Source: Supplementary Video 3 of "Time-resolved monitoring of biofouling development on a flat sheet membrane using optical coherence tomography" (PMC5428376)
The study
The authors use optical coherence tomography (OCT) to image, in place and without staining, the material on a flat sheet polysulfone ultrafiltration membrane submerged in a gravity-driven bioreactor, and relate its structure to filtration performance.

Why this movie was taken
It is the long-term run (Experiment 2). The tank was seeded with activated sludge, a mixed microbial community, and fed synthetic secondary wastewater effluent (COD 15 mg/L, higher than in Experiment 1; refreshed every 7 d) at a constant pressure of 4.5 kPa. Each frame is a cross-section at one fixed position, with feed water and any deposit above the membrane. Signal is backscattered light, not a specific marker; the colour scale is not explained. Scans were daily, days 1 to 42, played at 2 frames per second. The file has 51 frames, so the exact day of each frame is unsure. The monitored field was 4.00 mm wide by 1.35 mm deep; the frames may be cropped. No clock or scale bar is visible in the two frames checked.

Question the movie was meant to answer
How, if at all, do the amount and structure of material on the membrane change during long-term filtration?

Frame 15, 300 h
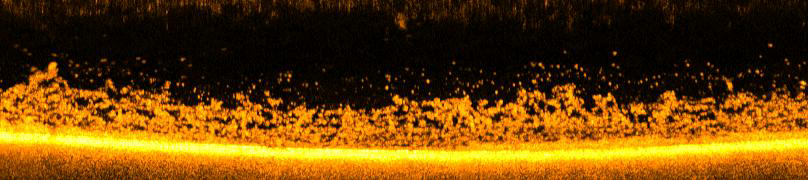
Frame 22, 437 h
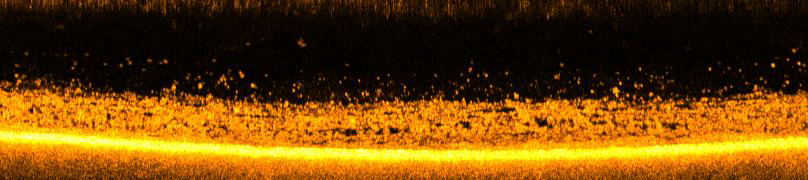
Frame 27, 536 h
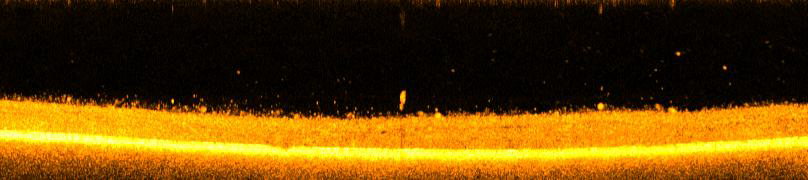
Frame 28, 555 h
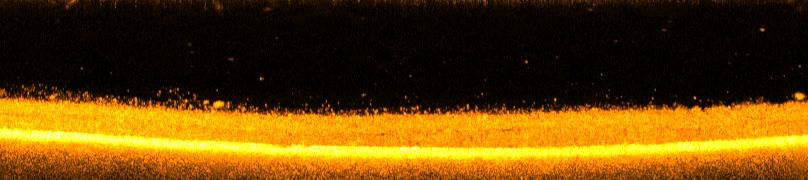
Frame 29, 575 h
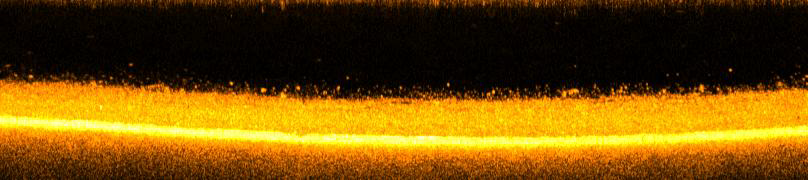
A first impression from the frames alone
The mat shrinks from its base while its upper layer holds or thickens. Seen: cavities and slits sit progressively closer to the membrane while the material above them keeps or gains thickness, and the porous mat becomes nearly solid. Established: at constant total pressure, compressive stress in a filter cake is greatest at the membrane. Inference: a weakened basal matrix (starvation, oxygen loss, EPS breakdown) yields under drag. Long persistence of cavities before rapid loss suggests delayed yielding rather than immediate elastic compression.

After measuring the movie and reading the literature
Old mat squashes throughout while new mat settles
In a microbial mat on a water filter, the older material was squeezed through its whole tracked depth, if anything more in its upper half, while the top was topped up, so it only looked as if the mat was shrinking from its base.

The cause of the sinking cannot be tested here: there is no pressure release, flux, oxygen or viability record for this run, the frames are unevenly spaced, and no second movie covers this stage. What can be tested is where in the mat the squeezing happens.

A microbial mat on a filtering membrane became denser and thinner between frames 22 and 28. The first reader saw holes sink towards the membrane while the material above held or thickened, and proposed that a weakened base was yielding. The sinking and thinning are real, and one slit was followed above a mirrored-image null in 3 of 3 steps; the second slit was only at the null.

The base is not where most of the early squeezing lies. From frame 22 to 23, displacement rises nearly linearly from 1.0 px near the base to 8.6 px near the top. A synthetic uniform squeeze gives that form; a basal squeeze plateaus. Fitting lower and upper halves separately in eight lateral blocks, the lower half strained more in 0 of 8 blocks (upper in 7) in that step, and in 1 of 8 (upper in 7) in the next. A synthetic base-only squeeze was found in 8 of 8 blocks. These blocks belong to one mat and are not replicates.

The upper layer holds because the top is made good. Had the old mat simply followed its fitted strain, the surface would have dropped further: the actual top is higher in 8 of 8 blocks in both steps, by 5.1-10.7 and 2.1-11.8 px. Settling particles are a likely source, but their capture was not tracked.

Some results speak the other way. Frames 25-26 pooled are base-weighted (P 0.97), though blocks split 3 to 3; frames 27-28 lean lower, 4 to 2; the slit gap shrank less than the material beneath. Matches there are weak (NCC 0.22-0.39), so a late basal mode remains open. No structure can be carried across frames 24-25.

'Persistence before yielding' is also weak. Four frame pairs are duplicates, and frames 20-22 keep substrate speckle that later pairs to frame 28 lose, so spacing or handling was uneven.

The paper already reports collapse from day 8 and compression by continuing deposition, drawn in Fig. S1; Figs 7 and 8 show only days 5 and 42. Packed bases with movement shifting upward are known in microgel cakes. Verdict: known-type cake compaction, with depth-resolved strain as the addition. Timestamped hourly scans with a pressure release would settle the late phase.

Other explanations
1. Basal shrinkage under an intact upper layer (first reader). For: f25>26 pooled, f27>28 4/2, slit-gap ratio. Against: lower half strains more in 0 of 8 and 1 of 8 blocks in f22>23 and f23>24. About 5% for f22-24; about 30% for a late component in f25-28.
2. Starvation, oxygen loss or EPS breakdown at the base. No data for; no basal localisation in the best steps. About 5% as a localised cause; general weakening untestable.
3. Delayed yielding. For: about 3% per frame over f20-22, then 20-24%. Against: 4 frame pairs (42/43, 45/46, 47/48, 49/50) are duplicates, and f20-22 keep substrate speckle (r 0.35, 0.27) that 6 of 6 later pairs to f28 lose (0.02-0.06), suggesting closely spaced or undisturbed scans. Earlier steps f10>11 and f12>13 also compact strongly between nearly still pairs. Cannot tell; about 20%.
4. Imaging-plane shift. For: f24>25 and f28>29 do not match; speckle is lost after f22. Against: 8 of 8 blocks match above null in f22>23 and f23>24. About 5% there; cannot be excluded for f24>25.
5. Optical or display effect. Brightness alone does not move features linearly relative to the membrane. About 3%.

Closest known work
Nearest opened: PMC5428376 (source): layer collapse from 8 d and compression under continuing deposition in this same mat. Left as new: a depth-resolved strain measure showing that in 2 steps strain is spread through the mat and not concentrated at the base, and that outer thickness understates it.
PMC8213765 (opened by passages): soft microgel cakes; packing density rises towards the membrane, and rearrangements move towards the cake surface once the base is packed. Same idea as a packed base that yields less; differs in being synthetic, short and not growing.
PMC6908707 (opened by passages): inhomogeneous deformation inside a compressed microgel cake.
PMC5531554 (opened by passages): compressibility of bioreactor fouling layers from resistance; no internal imaging in the passages read.
PMC8950030, PMC12943706 (search abstracts only): OCT of membrane fouling.
Searches; main membrane journals are largely outside this reach.

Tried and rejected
Brightness kymograph alone: cannot separate compaction from deposition. Displacements below height 14: pinned by the membrane edge. Linking objects over f24>25 and f28>29: match near null. Strain per day: uneven frames, four duplicate pairs. 'Base-weighted f25>26' as a firm exception: the block test splits 3/3. 'Exactly uniform' strain: replaced by even or slightly top-weighted after the block test. Late frames f29-51: many matches near null, while true duplicates return scale 1.00. Literature search for image correlation in biofilm OCT found eye and elastography papers.

